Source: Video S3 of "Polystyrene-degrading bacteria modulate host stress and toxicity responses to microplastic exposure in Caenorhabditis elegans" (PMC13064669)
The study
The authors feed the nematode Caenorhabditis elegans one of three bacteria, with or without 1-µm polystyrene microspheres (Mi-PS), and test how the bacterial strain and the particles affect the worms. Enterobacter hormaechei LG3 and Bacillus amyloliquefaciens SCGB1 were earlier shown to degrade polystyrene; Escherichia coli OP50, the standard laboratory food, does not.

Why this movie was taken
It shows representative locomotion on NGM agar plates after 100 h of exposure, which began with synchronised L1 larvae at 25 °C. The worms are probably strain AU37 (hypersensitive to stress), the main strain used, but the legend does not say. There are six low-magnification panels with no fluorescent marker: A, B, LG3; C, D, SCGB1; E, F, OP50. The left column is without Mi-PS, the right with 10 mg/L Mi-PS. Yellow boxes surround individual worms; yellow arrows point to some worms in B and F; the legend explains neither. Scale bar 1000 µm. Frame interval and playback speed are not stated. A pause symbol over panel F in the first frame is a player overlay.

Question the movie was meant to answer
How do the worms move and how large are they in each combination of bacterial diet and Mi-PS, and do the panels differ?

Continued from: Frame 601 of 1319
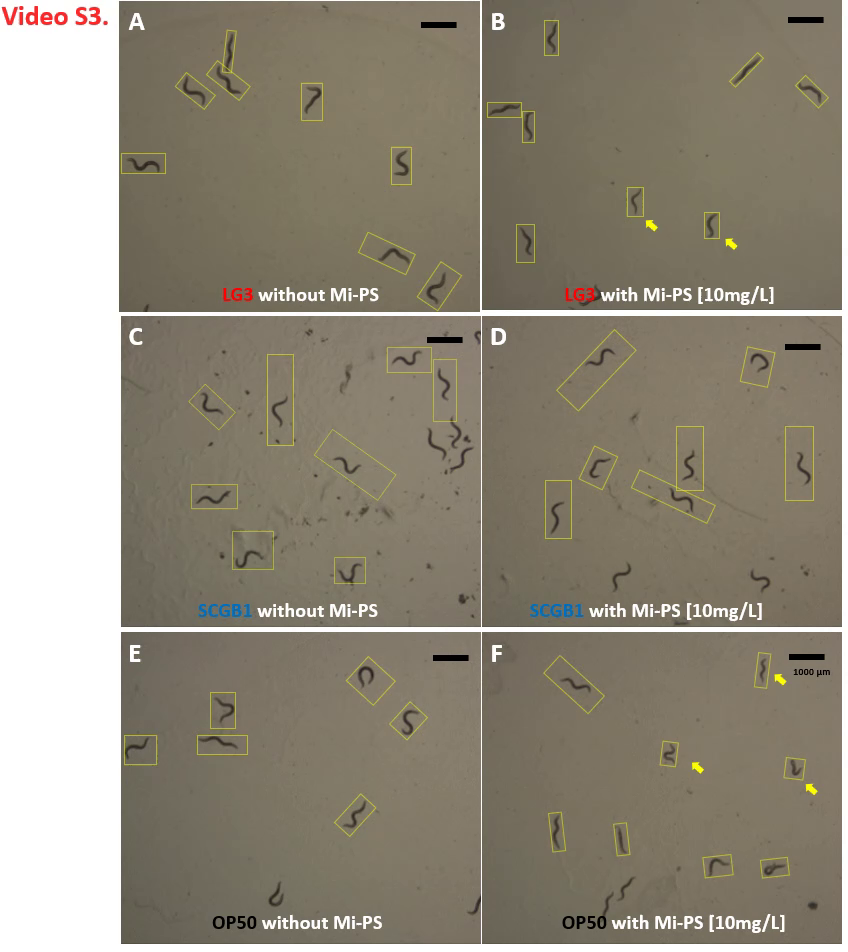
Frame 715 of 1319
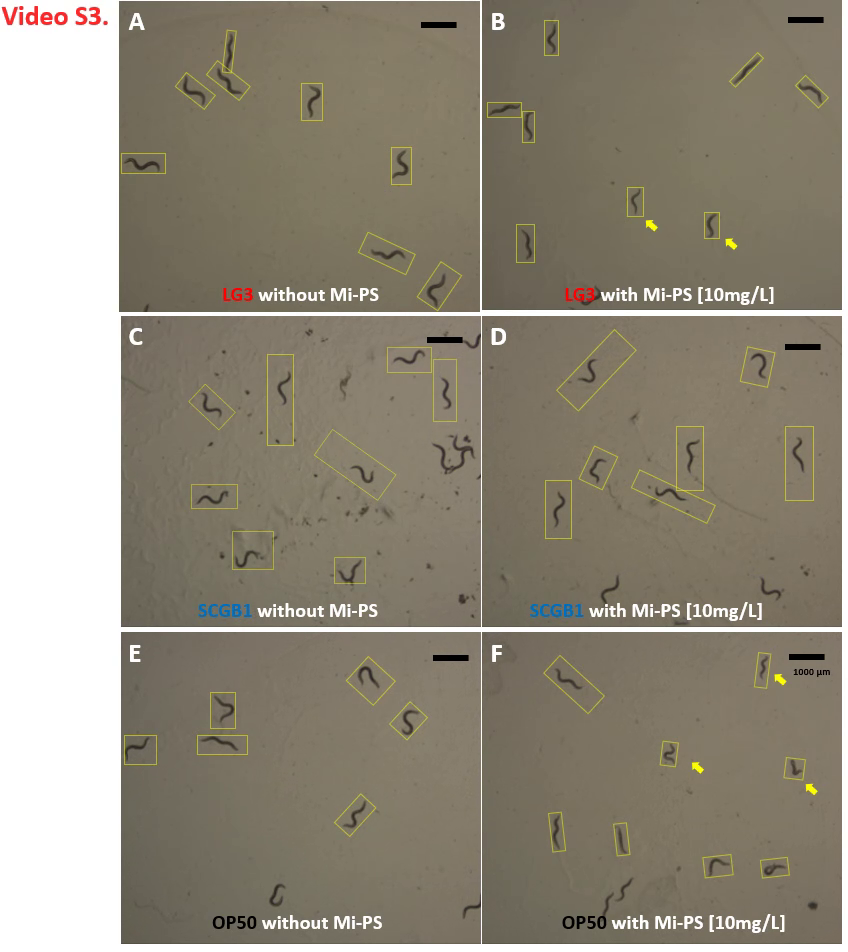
The SCGB1-fed worms are steadily converting body bends into forward travel, with or without Mi-PS. The faster boxed worms gain about 0.4-0.65 mm, and both unboxed worms with Mi-PS shift roughly 0.4-0.5 mm. Progress is gradual and curvature alternates as they go, as expected when the agar resists sideways slip and the travelling wave drives the body forward. Two do something else: without particles, the compact-box worm turns back along its path again, and with Mi-PS, the C-shaped worm mainly opens its bend.

On LG3 without Mi-PS, the hooked worm again relaxes into an S and the arched one spreads into a wave. With particles the short arrowed worms stay nearly fixed, but one longer worm passes a bend along and shifts about 0.1 mm, so particles do not stop the wave in every animal. This matches the earlier pass and adds no replicates. On OP50, the arch without particles loosens while its unboxed neighbour curls from a hook towards a C, both almost in place; one worm with Mi-PS runs about 0.3 mm, then slows sharply midway. That switch within one animal looks more like a change of behavioural state than constant weakness, though fatigue cannot be excluded.

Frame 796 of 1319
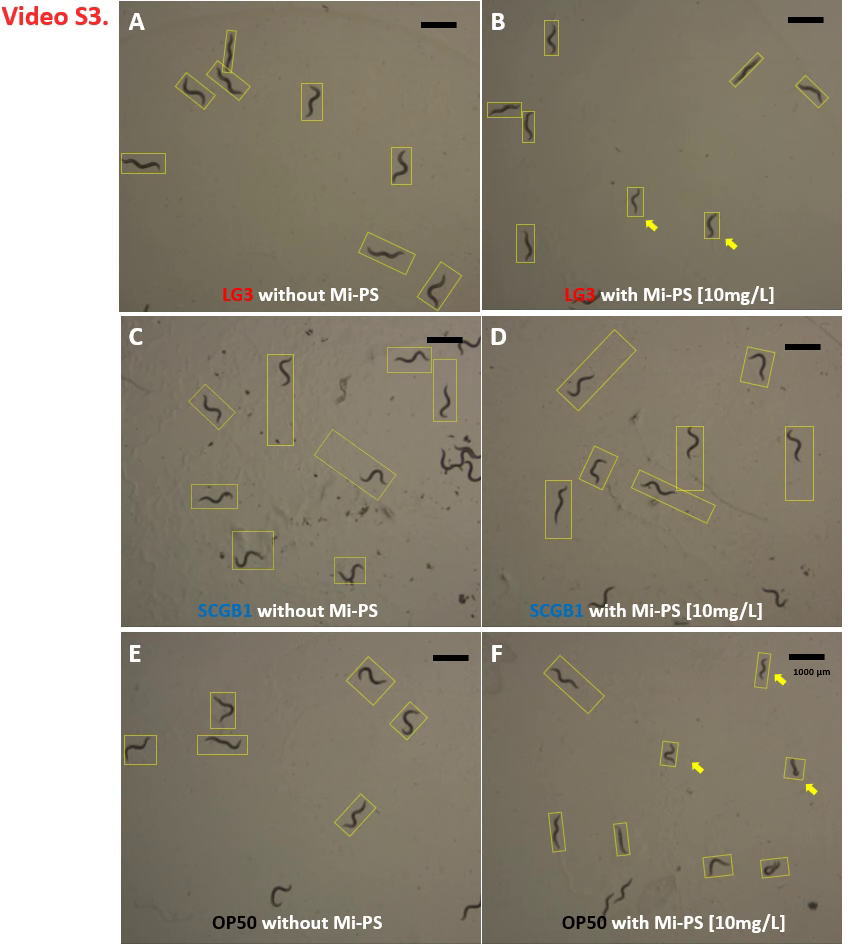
The SCGB1-fed worms near the end of the same replayed run with the wave gripping the agar fairly well, with or without Mi-PS. Without particles, one worm inverts from a U into an arch, a little over half a wave cycle, while advancing roughly 0.3 mm. A full cycle would carry it about 0.5 mm, some three quarters of its body wavelength of about 0.65 mm, so about a quarter of the wave is lost to slip. That ratio does not depend on playback speed. With Mi-PS, several boxed worms and both unboxed ones gain a similar 0.25-0.45 mm, and their ratio is much the same, so particles do not visibly impair traction here.

On OP50 without Mi-PS, the arched worm reshapes into an S late in the interval with almost no travel: a new opposite bend enters at one end and the arch slides along the body, so the wave moves, but by well under one cycle. With Mi-PS, one arrowed OP50 worm refolds tightly and another worm creeps about 0.1 mm. LG3 worms with particles stay still; of those without, one shifts about 0.1 mm.

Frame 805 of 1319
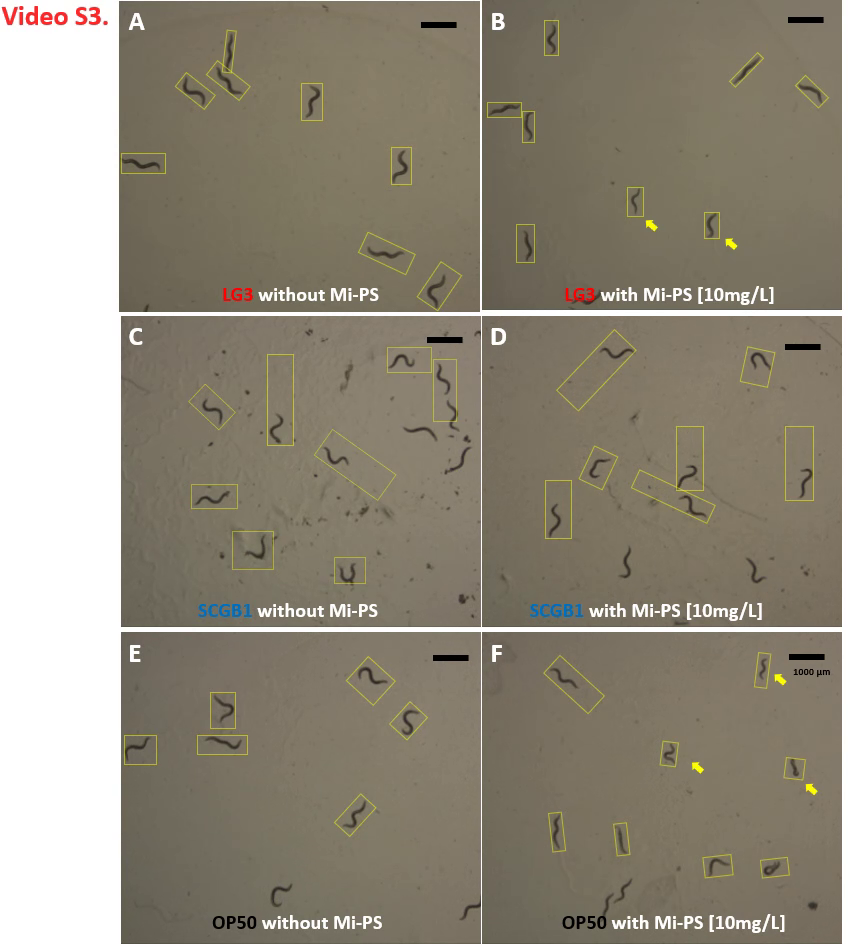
The SCGB1-fed worms have not reversed: with or without Mi-PS, they switch together to the opposite ends of their boxes, and the knot without particles comes apart at once, so the clips have restarted for a third time, again after about 300 frames. LG3 and OP50 worms do not jump; their clips run separately and these few frames are too short for them to change.

Start and end postures give the net result of the run. With Mi-PS, four boxed worms and both unboxed ones differ by about 0.9-1.4 mm; without, two boxed worms differ by about 1.3 and 1.7 mm and others by less. Particles therefore do not visibly abolish long runs on SCGB1, though the farthest traveller is without them. The travellers pass only about two to three bending waves along the body, roughly 0.4-0.6 mm each, with similar counts in both treatments; that is probably several seconds at typical crawling rates. In other studies, roaming and dwelling last minutes (PMC10752585), so so short a sample cannot establish which state diet favours.

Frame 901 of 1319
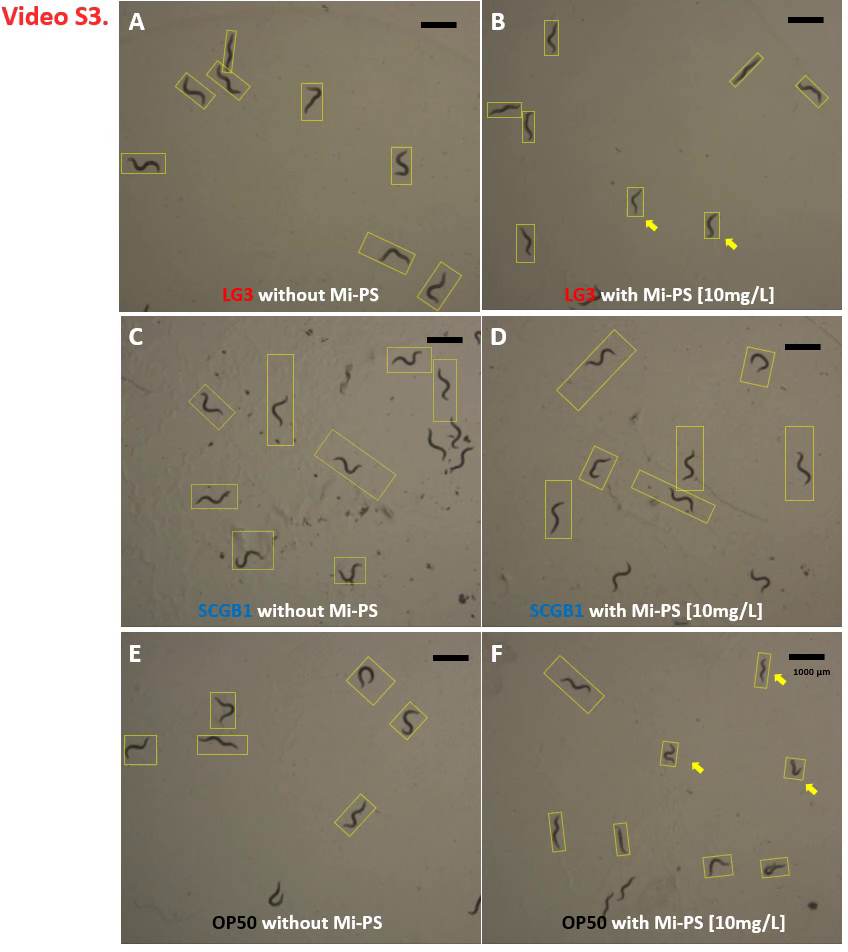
The SCGB1-fed worms are steering as well as propelling themselves. Without particles, the unboxed worm that joins the cluster starts nearly straight, bends its leading end toward its neighbours, and the rest of the body follows round the same curve. This turn of very roughly 60-90° needs no visible reversal or omega bend. In other studies head-bending motor neurons with stretch feedback coordinate such steering (PMC6010301); whether it is following a cue or meets the group by chance is unknown. This is again the replayed run. Worms in the longest boxes gain about 0.35-0.55 mm with or without particles. Compact boxes hold short runs too: without particles, one worm unrolls from a hook into a wave and shifts about 0.4 mm, and another moves about 0.2 mm.

The LG3 and OP50 clips restart slightly later, at different moments, so their sudden arches and hooks are resets. Afterwards one OP50 worm with Mi-PS covers about 0.3 mm, while the OP50 arch without particles and LG3 worms with Mi-PS hardly change.

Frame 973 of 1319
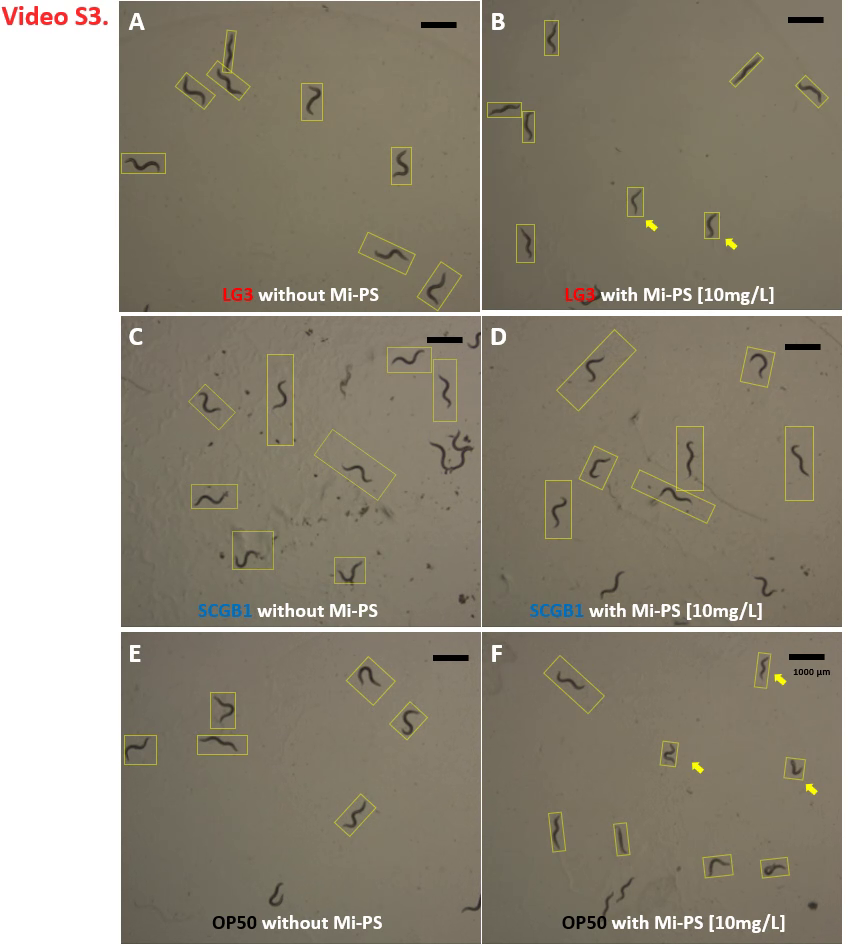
The SCGB1-fed worms are still in the replayed forward run, but the population is mixed. With or without Mi-PS, the travellers gain about 0.25-0.45 mm; without particles, the one in the tallest box goes from a single bend to an S as it advances, showing the wave moving along its body. Other worms do not run: without particles, one compact-box worm comes to a stop and begins to turn back, another holds its wave after its short run, and with particles the C-shaped worm keeps its bend. So this diet does not put every animal into a run; some are probably pausing or dwelling.

On LG3 without Mi-PS, the hooked worm unfolds into an S in place, while the arched one spreads into a wave and shifts about 0.1 mm, so it can propel itself, only slowly here. LG3 worms with particles, including the short arrowed ones, barely change in this stretch. On OP50, the arch without particles opens almost in place, whereas one worm with Mi-PS runs roughly 0.25 mm and then slows near the end, showing that it can propel itself but does not keep it up.

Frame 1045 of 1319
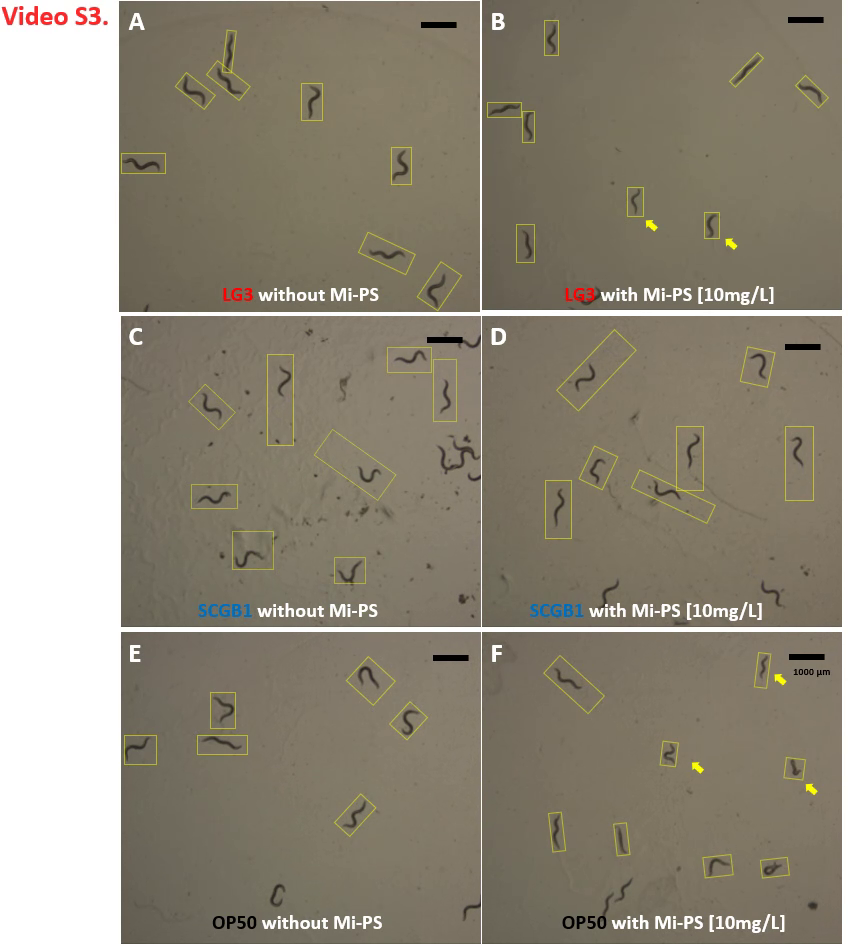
The SCGB1-fed worms keep propelling themselves in this replayed run, with or without Mi-PS. Without particles, the worm in the slanted box turns from an arch into a U, about half a wave cycle, while gaining roughly 0.3 mm. That agrees with the opposite half-cycle I measured earlier, about 0.5 mm per full wave, with some slip. With Mi-PS, travellers gain about 0.25-0.35 mm, and one hook opens into an S. Not every SCGB1 worm goes forward: without particles, the one that turned back retreats about 0.1 mm.

The unboxed OP50 worm without particles shows how strong bending can fail to move a body: it closes from a hook into a C nearly in place. Its muscle is probably shortening along one side over most of its length, so it lacks the alternating bends that push it along. This says little about its strength. The arched OP50 worm barely changes, and one with Mi-PS creeps only about 0.1 mm.

On LG3, one worm without particles shifts about 0.1 mm. With particles, one longer worm creeps under 0.1 mm while the rest, including the short arrowed ones, stay still.

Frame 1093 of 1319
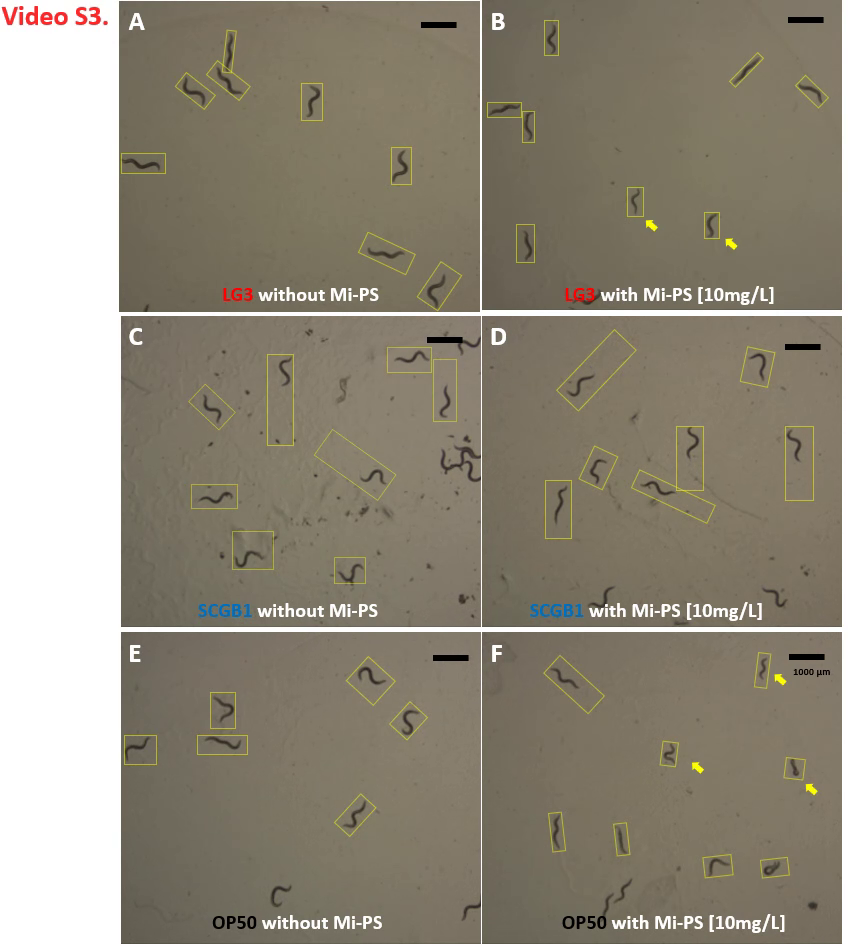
The SCGB1-fed worms are near the end of the replayed forward run, with bending waves still producing travel with or without Mi-PS. The clearer travellers gain about 0.15-0.3 mm, including both unboxed worms with particles. Without particles, the worm in the slanted box reshapes from a U back into an arch while gaining roughly 0.2 mm. That is only about a third of a wave cycle, so it still fits about 0.5 mm per cycle; a U or an arch marks wave phase only coarsely.

On OP50 without Mi-PS, the unboxed worm that had closed into a C reopens to a hook, and the arched one forms an S, both almost in place. This cycle of closing and release argues against locked, hypercontracted muscle. In both, a new opposite bend enters at one end and displaces the old one along the body, so bends are passed on, but too slowly to carry the worm far. With particles, one arrowed worm refolds, so it can move despite going nowhere.

LG3 worms with Mi-PS stay still, while those without barely shift.

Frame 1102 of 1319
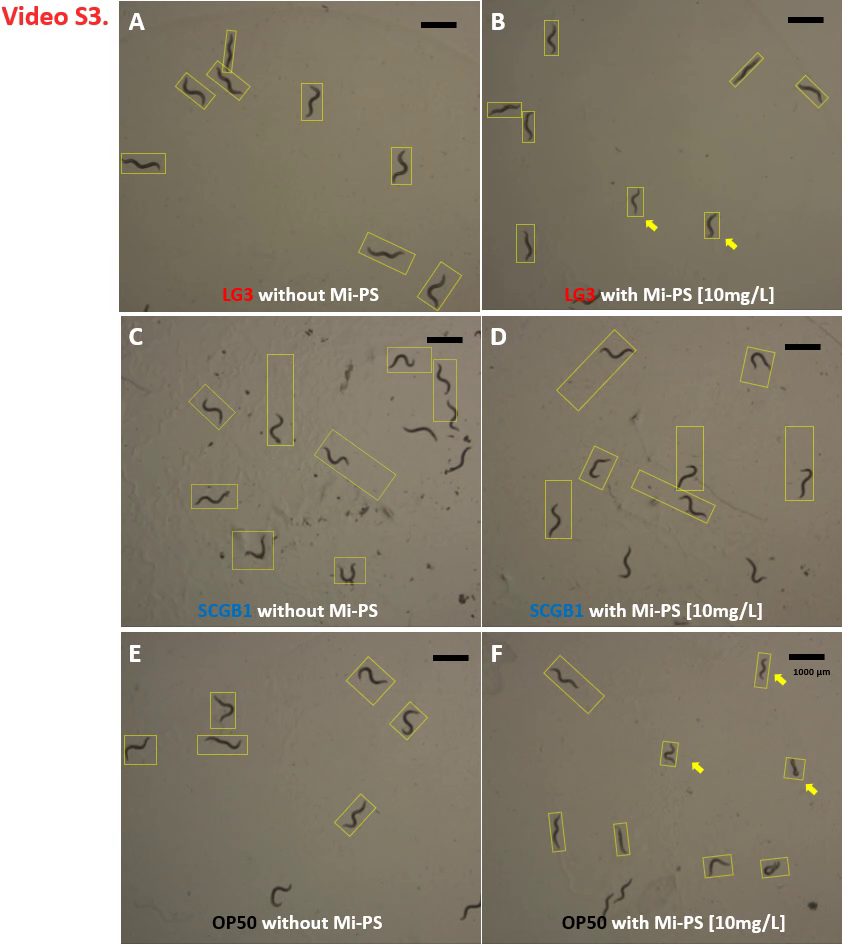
The SCGB1-fed worms have not moved this far: having crawled without pause, with or without Mi-PS, they switch together to the opposite box ends. The knot without particles comes apart in the same step, so the clips restart a fourth time after about 300 frames.

Comparing end with start shows where each worm went during the run. With particles, the main travellers moved about 0.9-1.4 mm in different directions, some toward opposite sides of the field, and those without particles, up to about 1.7 mm, also diverged. That rules out plate drift and argues against a strong shared gradient pulling them all one way. It fits undirected exploration better, although individual local cues remain possible. Without particles, one unboxed worm lies well inside the field edge at the end but at most its tip shows at the start, and another has come in beside the knot, so both probably crawled in.

LG3 and OP50 worms essentially keep their postures over these few frames; their own clips have not yet restarted. One arrowed OP50 worm may tighten very slightly, too little to interpret.

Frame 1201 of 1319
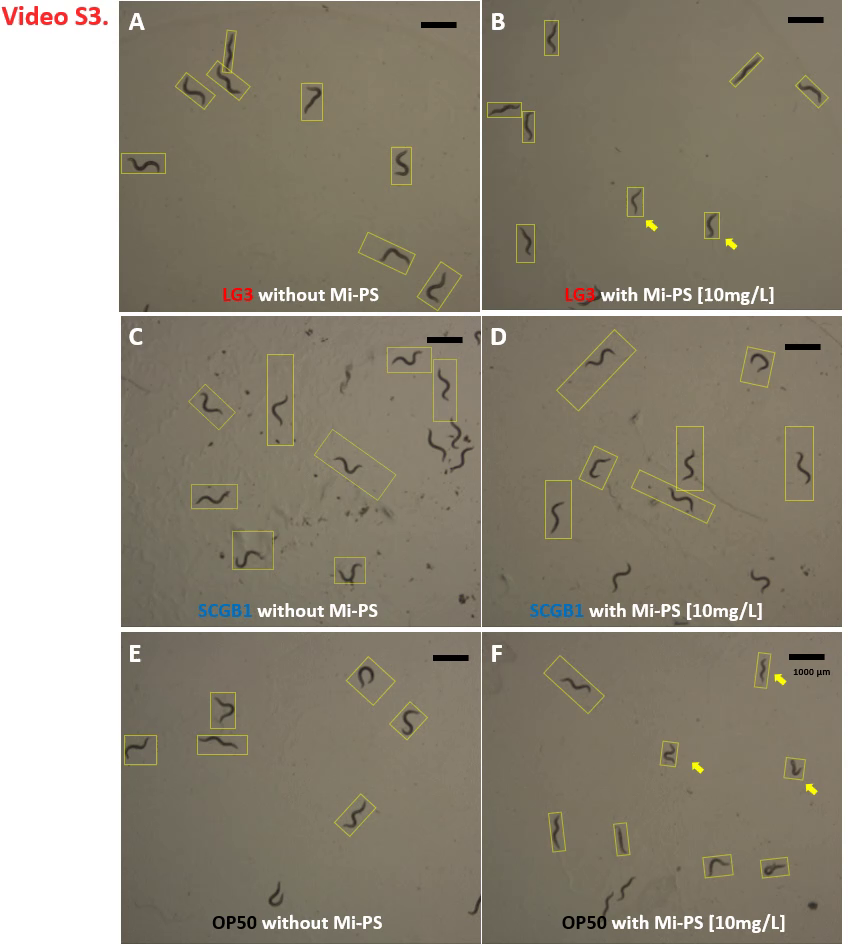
The SCGB1-fed worms repeat the same forward run, gaining about 0.35-0.5 mm in the longer boxes with or without Mi-PS, while one C-shaped worm with particles holds its bend. Without particles, the cluster forms by convergence: the unboxed worm curves in, and a neighbour also crawls roughly 0.5 mm toward the group. In other studies, nose touch often triggers reversal; I see none here, though contact is not clearly resolved. Shared attraction or chance could explain the meeting. Part of a worm now appears at the field edge, supporting my reading that it crawled in.

The LG3 and OP50 clips reset after the SCGB1 clips, so the abrupt arches and hooks are not muscle action. Afterwards, one OP50 worm with Mi-PS creeps about 0.3 mm, still showing coordinated propulsion. The OP50 arch without particles persists, and LG3 worms with particles, including the short arrowed ones, stay nearly fixed. These are repeats, so the diet contrast is no better replicated.

